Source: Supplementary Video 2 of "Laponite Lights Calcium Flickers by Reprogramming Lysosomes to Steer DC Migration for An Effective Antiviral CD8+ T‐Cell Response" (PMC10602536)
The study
The authors treat cultured dendritic cells (apparently mouse) with laponite, a synthetic silicate clay made of disc-like nanosheets, and test how it affects the cells' calcium, cytoskeleton, migration and ability to activate T cells, with a view to using it as an adjuvant for dendritic cell vaccines.

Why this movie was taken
It is the control without laponite, in which cells receive only HBSS buffer. Companion movies show cells given laponite alone, or laponite with thapsigargin or with the calcium chelator BAPTA-AM. Green is Fluo-4 AM, a cytosolic calcium indicator that is brighter when calcium rises. The recordings were made in calcium-free medium, with images taken every 320 ms according to the text. There is a single panel, with one green cell-like object in view. No clock or scale bar is visible.

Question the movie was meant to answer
How does cytosolic calcium behave over time in a dendritic cell that has not been given laponite?

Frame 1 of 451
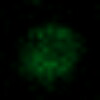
A dendritic cell at rest keeps its cytosolic calcium low, usually around 100 nM in other work, by pumping calcium into the endoplasmic reticulum through SERCA and out across the plasma membrane. Signals that generate IP3 open ER channels and release that store; normally, emptying it lets STIM proteins open Orai channels for refilling from outside. In dendritic cells such rises feed into actin remodelling, migration and maturation. Here the medium is calcium-free, so entry has almost no source, and any sizeable rise should come from internal stores, which a cell leaking or pumping calcium outward cannot easily replenish. This cell received only buffer, so the recording asks whether calcium stays flat or fluctuates spontaneously without laponite, as reported for some immature dendritic cells.

At the start the cell appears to be in a low-calcium state: Fluo-4 is dim in a roughly rounded body, although one pole is already about 1.5 times brighter than the rest. One image cannot say whether that pole holds more calcium, thicker cytoplasm or dye caught in organelles; the finer patchiness could be noise and compression. Since Fluo-4 is a single-wavelength dye, dimness alone cannot separate low calcium from weak loading; change over time will be more informative.

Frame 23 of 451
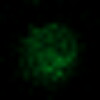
The dendritic cell holds its cytosolic calcium at the same low level over this interval, about 7 s if each movie frame is one 320 ms image. Fluo-4 stays dim, and no rise spreads through the cytoplasm as it would if IP3 receptors recruited one another into a wave. A steady level probably means that passive leak from the ER is matched by SERCA uptake and by export across the plasma membrane.

The small brighter patches change place from image to image without growing or travelling, so they are no larger than the flicker and cannot be read as local release. Single-cluster puffs would be hidden in that noise: in other cells they average about half a baseline in height and 25 to 30 ms at half-maximum (PMC9996433), far shorter than one image. One pole stays clearly brighter, forming a crescent about 1.7 times as bright as the rest of the body, which more likely reflects thicker cytoplasm or more dye there than a lasting calcium gradient, because free calcium normally evens out across a small cell within seconds.

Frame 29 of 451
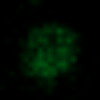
The dendritic cell stays at its low resting calcium over these roughly 2 s, if each movie frame is one 320 ms image. Calcium waves in other cells travel at about 10 to 30 µm per second, so one crossing a cell perhaps 10 to 15 µm wide would take about a second or less, yet should leave the whole cytoplasm brighter for seconds afterward. Fluo-4 shows no such rise, so IP3 receptors have probably not been recruited into cell-wide release.

The same pole remains about 1.7 times brighter than the rest while the fine spots and gaps within it rearrange in every image. That persistence fits thicker or more dye-rich cytoplasm better than repeated release. The gaps move too abruptly to be a nucleus or large vacuoles, so the fine patchiness is better read as noise and compression than as organelles.

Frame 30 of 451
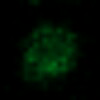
The dendritic cell shows no clear calcium change across this single step, about 0.3 s if each movie frame is one image. Fluo-4 is slightly brighter in one patch within the half that was already brighter, but other patches dim or shift at the same moment and the rest of the cytoplasm stays low, so the change is within the usual flicker.

A brief puff from one cluster of IP3 receptors could look like this, since such release stays within a few micrometres while calcium-binding proteins and diffusion dilute it. To count as release, the patch would need to recur at the same site or spread into neighbouring cytoplasm in later frames. The quiet cytoplasm also does not tell us how full the ER is: a loaded store with closed channels and a partly drained one would both leave Fluo-4 dim.

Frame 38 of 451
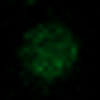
The dendritic cell keeps its cytosolic calcium low over these roughly 2.6 s (at 320 ms per frame), and the possible puff I raised at the last step gains no support. A bright Fluo-4 patch is still present in the same half one image later, but it has shifted sideways. It then fades within about a second without spreading into the neighbouring cytoplasm, while similar spots come and go elsewhere. A single brief release is not excluded, but repeated firing from a fixed cluster of IP3 receptors is unlikely.

A spot now brightens at the cell edge, where calcium entry would first appear. With almost no calcium outside, entry through Orai is an unlikely source, and one image cannot separate a thin membrane fold from noise. The steady average also shows no measurable decline, so any net calcium loss to the medium is probably too slow to lower resting Fluo-4 over the first 12 s.

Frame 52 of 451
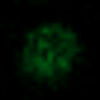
The dendritic cell remains at rest over these roughly 4.5 s (at 320 ms per frame), with no calcium rise that outlasts the flicker. The edge spot from the last step weakens within about a second, which fits noise or a passing fold better than sustained entry, as expected with almost no calcium outside.

Fluo-4 briefly forms a brighter band along the margin of the half that is usually brighter, then breaks into scattered patches less than a second later, while the rest of the cytoplasm stays dim. A regional release of that width should have diffused inward and raised the neighbouring cytoplasm before SERCA and the plasma-membrane pumps cleared it, so the band is probably uneven dye or thickness plus noise.

Fluo-4 binds calcium with a Kd near 350 nM in other work, leaving it mostly unbound at rest. A severalfold cell-wide rise should therefore stand out, although small changes could remain hidden.

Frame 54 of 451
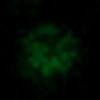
The dendritic cell shows no calcium event over these two steps, about 0.6 s at 320 ms per image. Fluo-4 brightens in a small spot within the usually brighter half, then one image later breaks into dim patches at other positions, with no rise in the cytoplasm between them. The slight overall dimming in the last image is within the flicker too. It is also unlikely to be real clearance, because SERCA and plasma-membrane pumps usually need seconds to lower calcium across a whole cell, and there was no preceding rise to clear.

The quiet is probably maintained by the gating of IP3 receptors, which in other work need both IP3 and some cytosolic calcium to open. With little of either, a chance opening would tend to die out before recruiting its neighbours. IP3 is not measured here, so that remains an inference.

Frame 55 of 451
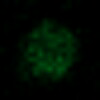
The dendritic cell remains at resting calcium across this single step, about 0.3 s at 320 ms per image. Fluo-4 fills the cell body a little more evenly, so the slight dimming in the previous image did not continue, which supports reading it as flicker rather than as pumps clearing calcium. The small recovery need not be release either: an ER release event can raise calcium this fast, but it should start from a focus and keep climbing or linger, whereas here patches brighten weakly in several places as others fade.

The half that is usually brighter still is, although its spots and gaps have rearranged again. Cytosolic proteins bind most entering calcium in other cells, so the small ER leak expected at rest would probably be buffered and pumped away without a visible Fluo-4 signal. The next images will show whether this slight brightening lasts.

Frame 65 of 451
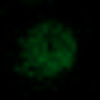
The dendritic cell stays at resting calcium over these roughly 3.2 s (at 320 ms per image), and the slight brightening in the previous image did not build into a rise. Fluo-4 brightens briefly in spots on opposite sides of the cell, but these fade within about 0.6 s. A broader patch then appears in the usually brighter half and has broken up about 0.6 s later, without leaving the surrounding cytoplasm raised. A release that wide would normally take seconds to clear, so uneven dye plus noise remains the better reading.

The cell has now been quiet for about 20 s. Spontaneous oscillations reported in immature dendritic cells draw on internal stores, so calcium-free medium alone need not abolish them at once. Their absence so far may mean little IP3 is being made, for example through low autocrine ATP signalling, but slow oscillations could have intervals longer than this.

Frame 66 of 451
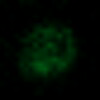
The dendritic cell shows no cell-wide calcium rise across this single step, about 0.3 s at 320 ms per image. Fluo-4 brightens in one patch near the margin of the usually brighter half, where the previous image was dim, while cytoplasm on the opposite side of that half and farther inward dims. A local release from IP3 receptors could brighten one patch this quickly, but it would not explain the simultaneous dimming elsewhere, so redistributed noise remains more likely. If the patch is real release, it should reappear at this site or fade outward into its surroundings.

I earlier allowed that dye-rich cytoplasm might explain the lasting brighter half, but free Fluo-4 diffuses across a small cell within seconds. Greater thickness in focus, or dye held in compartments, is therefore the better explanation. Neither would require a standing calcium gradient, so the cell still appears to be at rest.

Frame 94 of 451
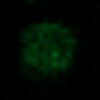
The dendritic cell shows no calcium rise over these roughly 9 s (at 320 ms per image), but its bright pole is slowly changing. The Fluo-4 crescent there dims by about 12%, the faint apron of signal beyond it fades by about 40%, and the cell shortens by about 4% along that axis, while the rest of the body keeps its brightness. A fall in cytosolic calcium or simple bleaching should dim the whole cell together, so the cell is more probably drawing cytoplasm in at that pole, or that pole is leaving focus; loss of dye from a compartment there is also possible.

The marginal patch I wanted to test does partly recur, but at slightly different points and no more strongly than the flicker elsewhere, and the compact spot now further inside has no raised surroundings. Neither is evidence of release.

The steady body signal says little about the store. In neurons, removing external calcium lets the ER drain within a few minutes, and cytosolic dyes report that leak poorly (PMC9491824).

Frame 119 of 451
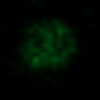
The dendritic cell shows no calcium rise over these roughly 8 s (at 320 ms per image), making about 38 s without one, while its bright pole keeps withdrawing. The Fluo-4 crescent dims by a further 7%, the apron beyond it is now faint, and the body stays as bright as before. The cell is about 14% shorter along that axis than at the start. The whole cell also shifts slightly away from that pole, which could be stage drift, but drift alone would not shorten it. Retraction of a thin edge or a slow tilt out of focus would explain this without any calcium signal.

The compact inner spot is gone about 1 s later, and the spots near the margin move between neighbouring positions, as noise would.

The calcium-free medium may itself quieten the cell. Human macrophages sense external calcium through G protein-coupled receptors that drive macropinocytosis, partly through PLC, and dendritic cells also lose macropinocytosis without it (PMC4823870). This control may therefore not represent usual resting activity.

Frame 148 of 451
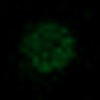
The dendritic cell remains without a calcium rise over these roughly 9 s (at 320 ms per image), making about 47 s. Fluo-4 brightens in separate spots near the margin and further inside, but none spreads or leaves the surrounding cytoplasm raised. The bright marginal spot from the last step is gone within about 1.6 s. Both the crescent and the body dim by about 5%, so bleaching, dye loss, focus or a small calcium decline could now all contribute, while the withdrawal of the bright pole has nearly stopped.

A dim gap lies in roughly the same part of the cell over the last 3 s or so, though its shape and exact position change. A dye-excluding vacuole is possible, but noise could equally produce it, and fluid uptake is a weak explanation here because constitutive macropinocytosis in human dendritic cells needs external calcium (PMC4823870).

The cell stays rounded, with no new protrusion. That fits a cell without a calcium signal driving actin remodelling, although the dim dye would miss thin dendrites or ruffles.

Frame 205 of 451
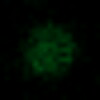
The dendritic cell shows no calcium rise over these roughly 18 s (at 320 ms per image), making about 65 s without one. Its slow decline has paused: the Fluo-4 crescent, the body and the cell's length all hold steady, and the cell shifts partly back toward its first position. Continuous bleaching or dye export should have kept dimming the signal, so the earlier local loss more probably came from the changing shape or focus of the bright pole. Opposing drifts could still cancel.

Fluo-4 repeatedly brightens along the same stretch of the bright margin, but the peak shifts and leaves no raised cytoplasm behind, so it does not show coordinated IP3 receptor release. Near the opposite margin, a small site becomes brighter on average than its surroundings, by about half at the end. A lasting focus suggests dye in an organelle or a thicker fold more than repeated release.

The possible vacuole from my last note now looks unlikely: the dim gap changes position and shape and nearly disappears at times, as noise would.

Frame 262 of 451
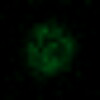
The dendritic cell shows no calcium rise over these roughly 18 s (at 320 ms per image), making about 84 s without one. Fluo-4 marks a small site near the margin opposite the bright pole that stays in place and, on average, is about 1.6 times as bright as the body. From image to image it flickers no more than other patches of cytoplasm, so its apparent comings and goings are noise on a steady bright structure rather than repeated firing. Dye trapped in an endosome or lysosome, or a fixed thick fold, explains that better than a cluster of IP3 receptors.

Lysosomes are also calcium stores: in mature dendritic cells, the lysosomal channel TRPML1 supports local activation of myosin II and fast migration (PMC8487646). Nothing here shows that pathway operating, and the cell stays rounded and in place. Dim gaps elsewhere keep rearranging, as noise would make them. The bright pole and body are nearly as bright as before. Spontaneous oscillations with periods up to about a minute now look unlikely in this cell.

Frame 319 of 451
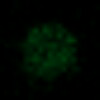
The dendritic cell shows no calcium rise over these roughly 18 s (at 320 ms per image), making about 102 s without one. The bright site near the margin opposite the bright pole keeps its place throughout, although single images draw it as a spot, a band or two weaker patches. Averaged over seconds, it fades a little, from about 1.6 to 1.5 times the body. A stationary, slowly fading focus fits dye held in an organelle, or a thick fold, better than brief openings of IP3 receptors.

The bright pole also keeps its lead: the Fluo-4 crescent remains about 1.4 times as bright as the body on average, and its weakness in the last image is flicker. Such a lasting difference cannot be free calcium waiting to even out.

The quiet cannot show that the stores are still full. If slow loss had emptied the ER enough to activate STIM and open Orai, calcium-free medium would keep that silent; restoring external calcium would reveal it.

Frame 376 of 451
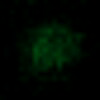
The dendritic cell changes shape over these roughly 18 s (at 320 ms per image) without any calcium rise. The bright pole draws in again, shortening the cell by about 10% along that axis, while a blunt, dim bulge extends from one flank by about a tenth of the cell's width. The bulge appears within the first 8 s or so and is still there at the end, so it is more than a ragged edge. A bleb or a broad protrusion could look like this; a slow roll of the cell could also move both margins. In either case the movement needs no visible calcium signal, and actin and myosin are not labelled here.

The Fluo-4 crescent dims by about 8% while the body holds its level, again pointing to lost thickness or focus at that pole. Spots in the bright half shift without raising the cytoplasm around them, as noise would.

If buffer was added during the recording, fluid shear could have released ATP, which in mouse dendritic cells releases ER calcium through PLC and IP3 receptors (PMC10511199). No such response is visible, though the time of addition is not marked.

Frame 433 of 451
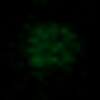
The dendritic cell shows no calcium rise over these roughly 18 s (at 320 ms per image), making about 138 s without one. It keeps its new shape: the blunt bulge on its flank persists, somewhat dimmer, and the shortened axis does not recover. The change is therefore lasting, not a passing raggedness, though a roll of the cell would look similar.

Fluo-4 now dims in both the crescent, by about 10%, and the body, by about 5%, and the small bright site opposite the bright pole fades toward its surroundings. Bleaching, dye export, focus or slow calcium loss could each do this, and a single-wavelength dye cannot separate them. The band and spot that return along one stretch of margin leave the cytoplasm inward of them unchanged, so they are not evidence of spreading release.

Most of the dye is retained, which suggests an intact plasma membrane, since free Fluo-4 would escape a ruptured cell within seconds to minutes. It does not show that the cell could respond: without a later stimulus such as ionomycin, true quiet and weak loading or responsiveness look alike.

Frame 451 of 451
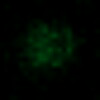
The dendritic cell ends the recording without a calcium rise: none appears in these last 5.8 s or so (at 320 ms per image), nor in the full 144 s. Fluo-4 brightens in a compact spot near the margin about 1 s before the end. The last image shows a broader, weaker patch slightly further inward, but similar patches appear elsewhere and the cytoplasm between them stays low, as noise would leave them.

The cell is dimmer than it began, by about 30% on average. Most of that loss is at the bright pole, where the crescent has lost about 40% against about 11% in the rest of the body. An even fall in cytosolic calcium would not do that, so withdrawal or defocus of that pole probably explains much of it. Nor can the quiet body show how full the ER is, since a largely drained store would look just as still.

For this one cell, then, calcium-free buffer alone triggers no visible store release. If cells given laponite in the same medium show a clear rise, spontaneous oscillation becomes a less likely explanation and release from internal stores a more likely one, though more control cells are needed.

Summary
A resting dendritic cell normally keeps cytosolic calcium low by balancing leak from its ER against SERCA uptake and export across the plasma membrane. IP3 receptors can release the ER store, and Orai channels normally help refill it from outside. In this calcium-free medium entry has almost no source, so any large rise should come from internal stores. No cell-wide Fluo-4 rise appeared in any of the 451 images (about 144 s at 320 ms). Patches brightened and faded from image to image, but none lasted, spread or exceeded the noise. Slow changes did occur. Average Fluo-4 fell by about 30%, mostly at one bright pole, where the crescent lost about 40% against about 11% in the rest of the body. That pole drew in between about 15 and 40 s and again after about 102 s, and a blunt bulge then extended from one flank and persisted. The local loss fits withdrawal or defocus of that pole better than an even fall in calcium, with bleaching or dye loss adding to it. IP3, store content and pump activity were not measured, so the mechanism behind the quiet is inferred.

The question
In this cell, cytosolic calcium stays without a wave, sustained rise or oscillation, though the dye drifts down. The movie answers the question for one cell. A whole-cell rise of more than about 5% lasting 4 s would have stood out, as would a local doubling lasting about a second or two; single puffs, about half a baseline high and 25 to 30 ms long in other cells (PMC9996433), would not. In the laponite companion movie, one cell shows eight rises to about 3 to 4 times baseline, each about 4 s long and 12 to 31 s apart if its frames are also 320 ms. Such a pattern could not have been missed here. The companion with thapsigargin and laponite still shows six smaller rises, and the one with BAPTA-AM and laponite shows none. Limits remain: Fluo-4 gives no absolute concentration, no later stimulus shows that this cell could respond, the time of buffer addition is unmarked, and calcium-free medium may drain stores or suppress normal activity. The other four files are labelled as Videos 1, 3, 4 and 5, which leaves this one as the buffer control.

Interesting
First, the bright pole keeps its lead for most of the movie, about 1.7 times the body early and 1.2 times late. It probably reflects thicker cytoplasm or dye held in organelles rather than a calcium gradient. In the laponite cell, the region brightest at rest rises proportionally less during each calcium rise, as trapped or nearly saturated dye would. Confidence is moderate; a calcium-insensitive cytosolic dye with z-stacks and organelle markers would test it.

Second, a small site near the opposite margin stays in place for most of the movie, is brightest from about 65 to 95 s, and fades later. It flickers no more than its surroundings, so trapped dye or a fold is likelier than repeated release. Confidence is moderate; a lysosome marker would test it. The shifting dim gaps, by contrast, have no fixed position and vanish on averaging, so they do not support a vacuole.

Third, the cell retracts one pole and bulges at a flank with no calcium rise. This could be slow actomyosin-driven shape change, blebbing, or a roll or focus drift. Confidence is high that the outline changes and low for the cause; a membrane marker with z-stacks, an actin reporter, and ionomycin or thapsigargin at the end would separate shape change from calcium or dye loss.

